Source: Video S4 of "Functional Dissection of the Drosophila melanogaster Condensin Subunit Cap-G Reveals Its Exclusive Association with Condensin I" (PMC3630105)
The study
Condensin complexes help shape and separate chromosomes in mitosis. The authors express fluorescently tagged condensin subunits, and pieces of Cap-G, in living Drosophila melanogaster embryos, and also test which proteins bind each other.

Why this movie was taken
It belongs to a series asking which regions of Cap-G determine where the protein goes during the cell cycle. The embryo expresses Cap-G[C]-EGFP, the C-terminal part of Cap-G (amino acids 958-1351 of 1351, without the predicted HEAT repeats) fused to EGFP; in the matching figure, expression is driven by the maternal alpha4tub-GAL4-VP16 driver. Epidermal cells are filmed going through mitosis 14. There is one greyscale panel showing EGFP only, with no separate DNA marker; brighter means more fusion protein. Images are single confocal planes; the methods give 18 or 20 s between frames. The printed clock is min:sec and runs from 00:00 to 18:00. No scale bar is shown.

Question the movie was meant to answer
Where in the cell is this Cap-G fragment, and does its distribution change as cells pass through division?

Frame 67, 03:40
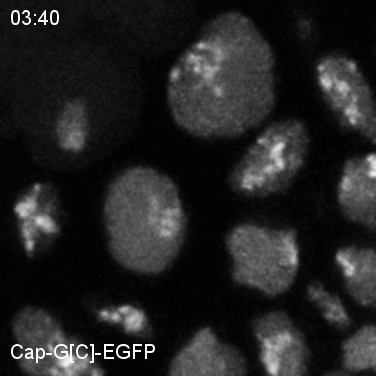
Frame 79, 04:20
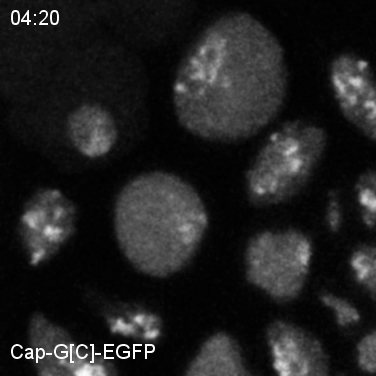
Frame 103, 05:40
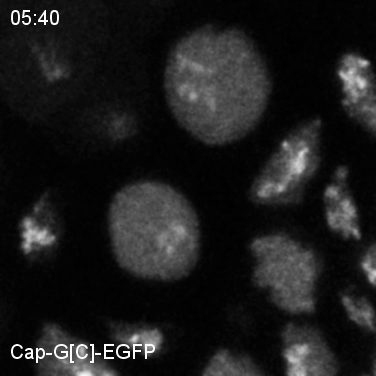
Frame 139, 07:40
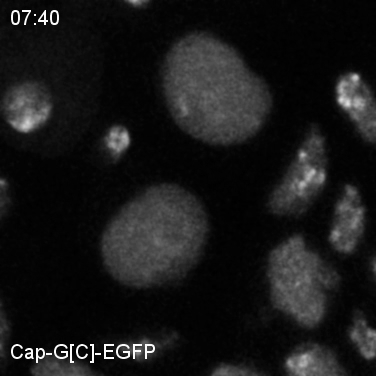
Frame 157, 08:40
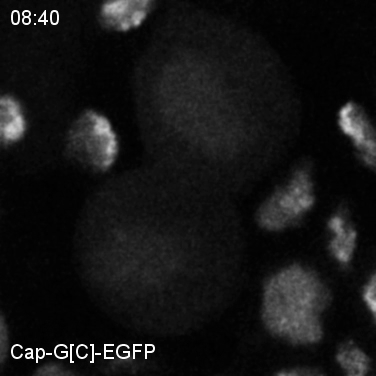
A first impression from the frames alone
Clumps dissolve inside still-closed nuclei more than a minute before the envelope leaks. Seen: clumps that lasted several minutes fade from about 05:00 and are almost gone by 06:00-06:40, while borders stay sharp until leakage is clear at 08:00. A third nucleus is already uniform from 15:00 and leaks by 17:20. Inference: a prophase signal may release the fragment from chromatin, the mirror image of its anaphase binding, so one switch could explain both. The weak point is that single planes can miss the clump-rich end, and one clump-poor neighbour never divides.

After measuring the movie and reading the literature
Condensin fragment's bright patches fade before nucleus opens
In two of two fly embryo nuclei followed into division, bright patches of a piece of the condensin protein Cap-G fade in the filmed plane about one and a half to two minutes before the nucleus leaks, probably because the piece lets go of the DNA early.

What cannot be settled comes first. This movie is a single optical plane with no DNA marker, so it cannot show that clumps are gone from a whole nucleus, and nothing in it tests a mechanism. No other movie of the paper carries this fragment. The claim rests on two nuclei in one embryo.

The C-terminal piece of Cap-G fills interphase nuclei and gathers in clumps that overlap HP1 in the paper's own two-colour figure, so they are heterochromatin. In 2 of 2 nuclei followed from clumps to leakage, the clumps fade before the nucleus leaks. In the largest, clump excess falls from 7.5% of in-plane signal at 3:00 to 2.5% at 5:00 and 0.3% at 6:00, while the surrounding cytoplasm stays dark until 7:40 and brightens at 8:00. In the nucleus below, most is gone by 6:20 and leakage starts at 7:40-8:00; a few specks persist. The lead is 80-120 s. A third nucleus is uniform from the moment it appears and is not counted.

The main rival is that the plane missed the clumps. A non-dividing neighbour does exactly that for minutes. Against it, only 1 of 12 other tracked nuclei shows sustained loss, and its losses are abrupt where the largest nucleus fades gradually. In Video S5 one rounded mitosis-14 nucleus keeps textured histone in plane until its envelope opens, so chromatin itself does not spread out. But rounding is special to dividing cells, and my test for freed protein failed: nucleoplasm rises 16% in one nucleus, yet two non-dividing nuclei rise 8-11%, and the second dividing nucleus shows no rise. In-plane mean also falls with the clumps. I put release before leakage at about 70%.

Why it would be released is open. Phosphorylation of the fragment, earlier loss of a tether, and displacement by loading condensin all fit. One switch explaining both release and late-anaphase rebinding is a suggestion only.

The paper reports weak chromatin binding in early mitosis, dispersal at envelope breakdown and late-anaphase rebinding. Its figure shows these same nuclei, half-faded in the panel called interphase and leaking in the one called prophase, but does not note the order. Left as new is that order and timing. Related behaviour is known: Rif1 in fly embryos is kept off chromatin by Cdk1 and rebinds in late anaphase, and chicken chromatin proteins leave in waves during prophase. Z-stacks with DNA and HP1 markers would decide it.

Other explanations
1) Plane or rotation misses the clump-rich end, including rounding of the nucleus at mitotic entry. Shown to happen in nucleus C, and the fall of in-plane mean with clump excess fits it. Against: such sustained loss in only 1 of 12 others but 2 of 2 dividing nuclei, gradual in A, abrupt in C. But rounding is specific to dividing cells, so the 12 are not a perfect control. About 25%.
2) Early partial leakage drains B: its median drops from 6:20 while the ring rises only at 7:40; its clumps had mostly gone by then. Not A (ring flat). Under 5% as main cause.
3) Chromatin itself spreads out: S5 histone stays textured (1 of 1). Under 5%.
If release is real, its cause is open, and the movie cannot choose between:
a) phosphorylation of the fragment by a mitotic kinase; the paper notes many predicted sites in the C-terminus;
b) loss of HP1 or another tether first; the paper shows HP1 absent from mitotic chromatin, but no HP1 co-precipitates with Cap-G;
c) displacement by loading full-length Cap-G/condensin I near centromeres in the same window (Fig 3B).
Excluded: field-wide focus change, bleaching, rescaling, splicing.

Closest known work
Nearest: PMC3630105 (source, opened): same movie and nuclei; reports weak chromatin binding in early mitosis and late-anaphase rebinding. What is left as new is only the order and timing: fading before leakage, by 80-120 s, in 2 nuclei.
PMC5963817 (opened, passages): Rif1 in Drosophila embryos; chromatin association inhibited by Cdk1, rebinding in late anaphase of mitosis 14, brightest over pericentric satellites. Similar tissue and logic; different protein, and the dissociation I read there occurs in S phase.
PMC8823707 (opened, passages): chicken prophase proteomics; chromatin proteins leave in waves, some from the start of prophase; HP1alpha and most others after envelope breakdown; condensin I accumulates. Same question, other protein and species.
PMC12528258 (opened, passages): Aurora B phosphorylates HP1alpha in prophase and reduces DNA binding; precedent for tether loss.
PMC6028534 and PMC9797191 (abstracts only): two-step condensin I binding in human mitosis; CAP-H tail regulates condensin I loading.

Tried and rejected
Nucleoplasm rise in A as proof of release: withdrawn, since two non-dividing nuclei also rise and B does not. Third nucleus as a repeat: its clumps are never seen. S3 full-length Cap-G as control: contrast 1.83 to 2.24 through prophase on a noisy baseline, no clear interphase clumps. Matching Fig 2B times to frames: by eye -6:00 resembles 5:20 and -3:40 resembles 8:20, which do not agree, so not used. PMC6022742 not readable. Searches for live HP1 or Polycomb prophase release in flies gave no direct match, so absence in print is not established.

